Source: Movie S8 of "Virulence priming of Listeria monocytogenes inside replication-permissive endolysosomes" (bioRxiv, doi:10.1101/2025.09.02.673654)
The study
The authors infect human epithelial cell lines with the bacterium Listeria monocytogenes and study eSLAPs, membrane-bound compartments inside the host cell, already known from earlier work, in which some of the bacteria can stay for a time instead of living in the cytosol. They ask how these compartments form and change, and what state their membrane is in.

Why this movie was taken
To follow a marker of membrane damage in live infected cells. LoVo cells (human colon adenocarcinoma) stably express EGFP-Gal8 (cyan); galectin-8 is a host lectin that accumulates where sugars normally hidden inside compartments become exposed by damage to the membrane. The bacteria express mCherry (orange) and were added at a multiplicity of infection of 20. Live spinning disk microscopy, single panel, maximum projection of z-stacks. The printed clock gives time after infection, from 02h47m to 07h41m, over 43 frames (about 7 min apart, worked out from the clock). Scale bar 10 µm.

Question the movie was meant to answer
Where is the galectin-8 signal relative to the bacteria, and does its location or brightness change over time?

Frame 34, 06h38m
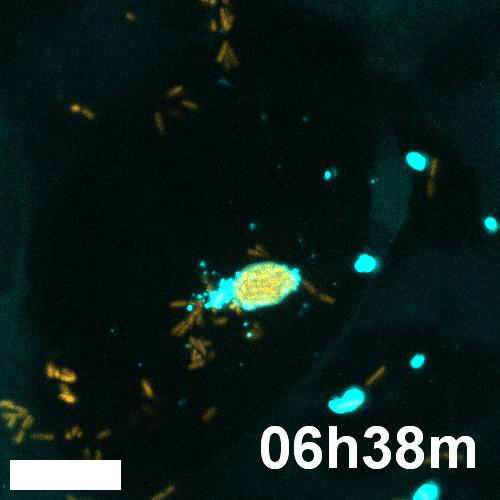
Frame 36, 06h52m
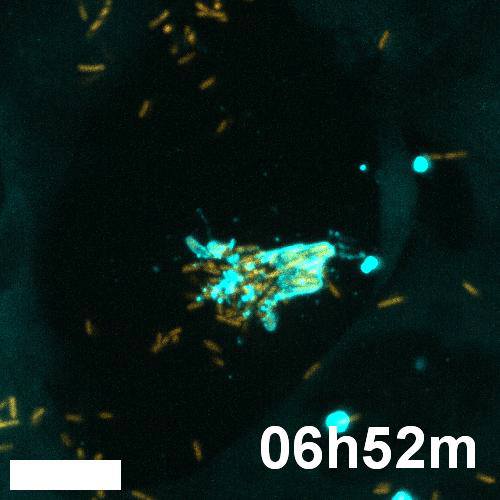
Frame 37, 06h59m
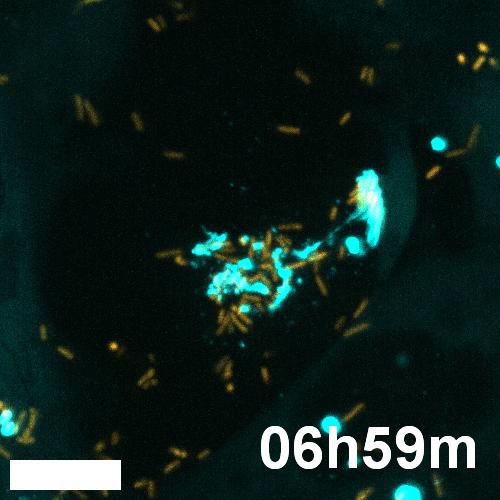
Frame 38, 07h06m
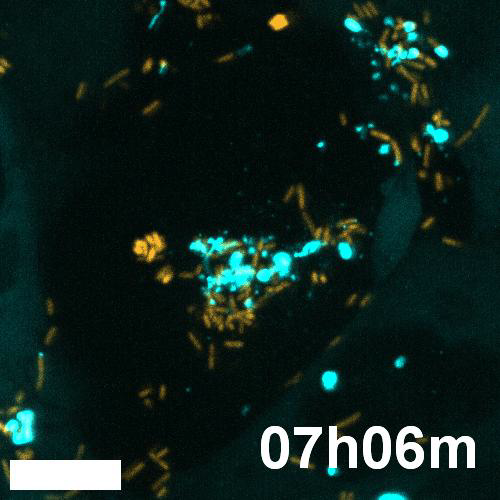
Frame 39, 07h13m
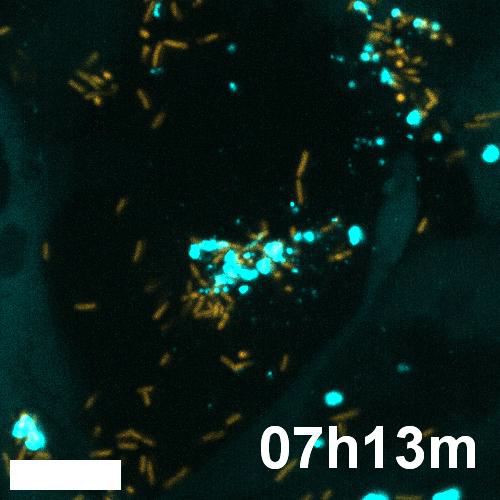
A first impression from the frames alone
Thin Gal8 threads extend from the compartment's corners before a large sheet is displaced the same way. Seen: at 06h52m the oval has become angular. Fine Gal8 threads leave its right corner toward the border, and another leaves the upper left. By 06h59m a sheet about 7 µm long lies about 8 µm away on the right-hand side, with a strand trailing back. By 07h06m it is gone, and a crowd of rods with Gal8 bodies lies near the upper-right border. Inference: threads leading in the direction of later movement suggest the membrane is pulled from outside at several points, by motors or tethers, as well as or instead of being pushed by bacteria. Traction may finish the rupture. This goes beyond the notes, which stressed the trailing strand and bacterial motility.

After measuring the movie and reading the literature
Escaping bacteria carry pieces of vacuole membrane along
When one Listeria compartment broke, a galectin-coated piece with roughly 10-20 bacteria in or under it appeared about 9 µm away within 7 minutes, and both ruptures in a sister movie sent out galectin sleeves, several with bacteria inside; threads seen beside the first piece pointed another way and give no support for pulling, while the actual force is untested.

What cannot be tested comes first: no movie combines galectin with actin or microtubules, so the force is not shown.

The late compartment in S8 is intact at 06h45m. At 06h52m its left half has spilled rods and its right half is an angular Gal8-outlined block. Faint threads do leave the right corner, well above background, and a weaker one the upper left. At 06h59m a 6.9 x 2.6 µm body lies 8.7 µm away at the right border, with a strand behind it. The reader's sequence is real, once.

Two corrections change its meaning. The 'sheet' holds bacteria: its mCherry equals 57% of the earlier block, roughly 11-21 rods, and isolated saturated Gal8 blobs show that this is not bleed-through. The site was empty in the previous four frames, so it is very probably a fragment of this compartment. And the threads point elsewhere: they run at -26° to a blob that was already there, while the fragment went +41 to +52°. They appear when rupture has begun, and similar threads occur in many frames without rupture. Traction is not excluded, but gains no support.

The sister Gal3 movie suggests another picture. Both ruptures in S7 send out blunt galectin sleeves. Of six sectioned in frame 22, four have a clear red peak on the axis (45-61 against 9-16 in control blobs); two are weak. Rods inside blunt sleeves fit bacteria pushing membrane outward. Evidence against a general rule: the early S8 rupture stays smooth, so sleeves or fragments with bacteria occur at 3 of 4 labelled ruptures, and the large fragment at 1 of 4. In S14, where membrane is unlabelled, rods leave singly. There one compartment became accessible to cytosol a frame before rods left, and one S7 compartment was galectin-flooded while round, so pushing appears to follow membrane failure. Whether ActA drives it is inference from the paper's fast actin recruitment; passive ejection remains possible.

The paper prints both events in Fig 2 but measures only mean galectin intensity and describes no sleeves, threads or fragments. Its model has single rods escaping after PlcB acts. The nearest opened paper shows Shigella remnants pulled away from the bacterium by dynein; Listeria protrusions of plasma membrane are also known. What is left as new is vacuole membrane leaving together with the bacteria, from four ruptures in two movies at 7 min sampling: a lead, not a mechanism.

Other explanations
1. Traction through the threads by motors or tethers: about 10% as main force, about 20% as contributor. For: threads are real, and Shigella remnants are pulled by dynein. Against: direction, timing, and threads elsewhere without rupture. Not excluded, since nothing labels motors or microtubules.

2. Passive ejection by pressure release or packed growth: about 25% as main force. For: fast, follows a tightly packed state. Against: ordered sleeves with rods on axis, though these do not rule it out. The remaining 10% is other or unknown.

3. The threads themselves: unrelated Gal8 tubules near the blob about 45%; scraps drawn out by escaping rods or fragments about 40%; load-bearing tethers about 15%.

4. Separate compartment rupturing at the border: about 5%. Against: empty site in frames 33-36.

5. Drift, splice or saturation artefact: under 3%.

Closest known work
Nearest opened: PMC10844605. Shigella vacuole remnants marked by galectin-3 are pulled off along microtubules by dynein. Same: galectin-marked membrane moves after rupture. Differs: there the membrane leaves the bacterium; here it moves together with many bacteria.

PMC7580998 (opened): first eSLAP paper; compartments rupture and bacteria disperse. Passages read do not describe membrane-carrying packets.

PMC12421892 (opened): Listeria cell-to-cell protrusions and their remnants. Same: rods in membrane sleeves. Differs: plasma membrane.

PMC3930863 (abstract only): Listeria motility remodels plasma membrane into protrusions. PMC7416114 and PMC5708623 (abstracts only).

Left as new: galectin-coated sleeves and one fragment leaving with bacteria as an eSLAP bursts.

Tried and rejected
Thread direction as predictor: off by 67-78°. Separate compartment at the border: site empty beforehand. Threads specific to rupture: no. Bacteria-free sheet: no. Bleed-through as the source of red: no for the sheet and 4 of 6 sleeves. Pushing as the cause of rupture: permeation seen first in two compartments. Sleeve sections in S7 frames 23-24 were mostly off-axis or overlapping and were not counted for or against (red 9-31 on axis, one clear peak of 35). S1 and S2 show bacteria already dispersed at the first frame viewed after rupture; S9 is crowded. Seven searches found no report of such sleeves, but they cover titles and abstracts only.

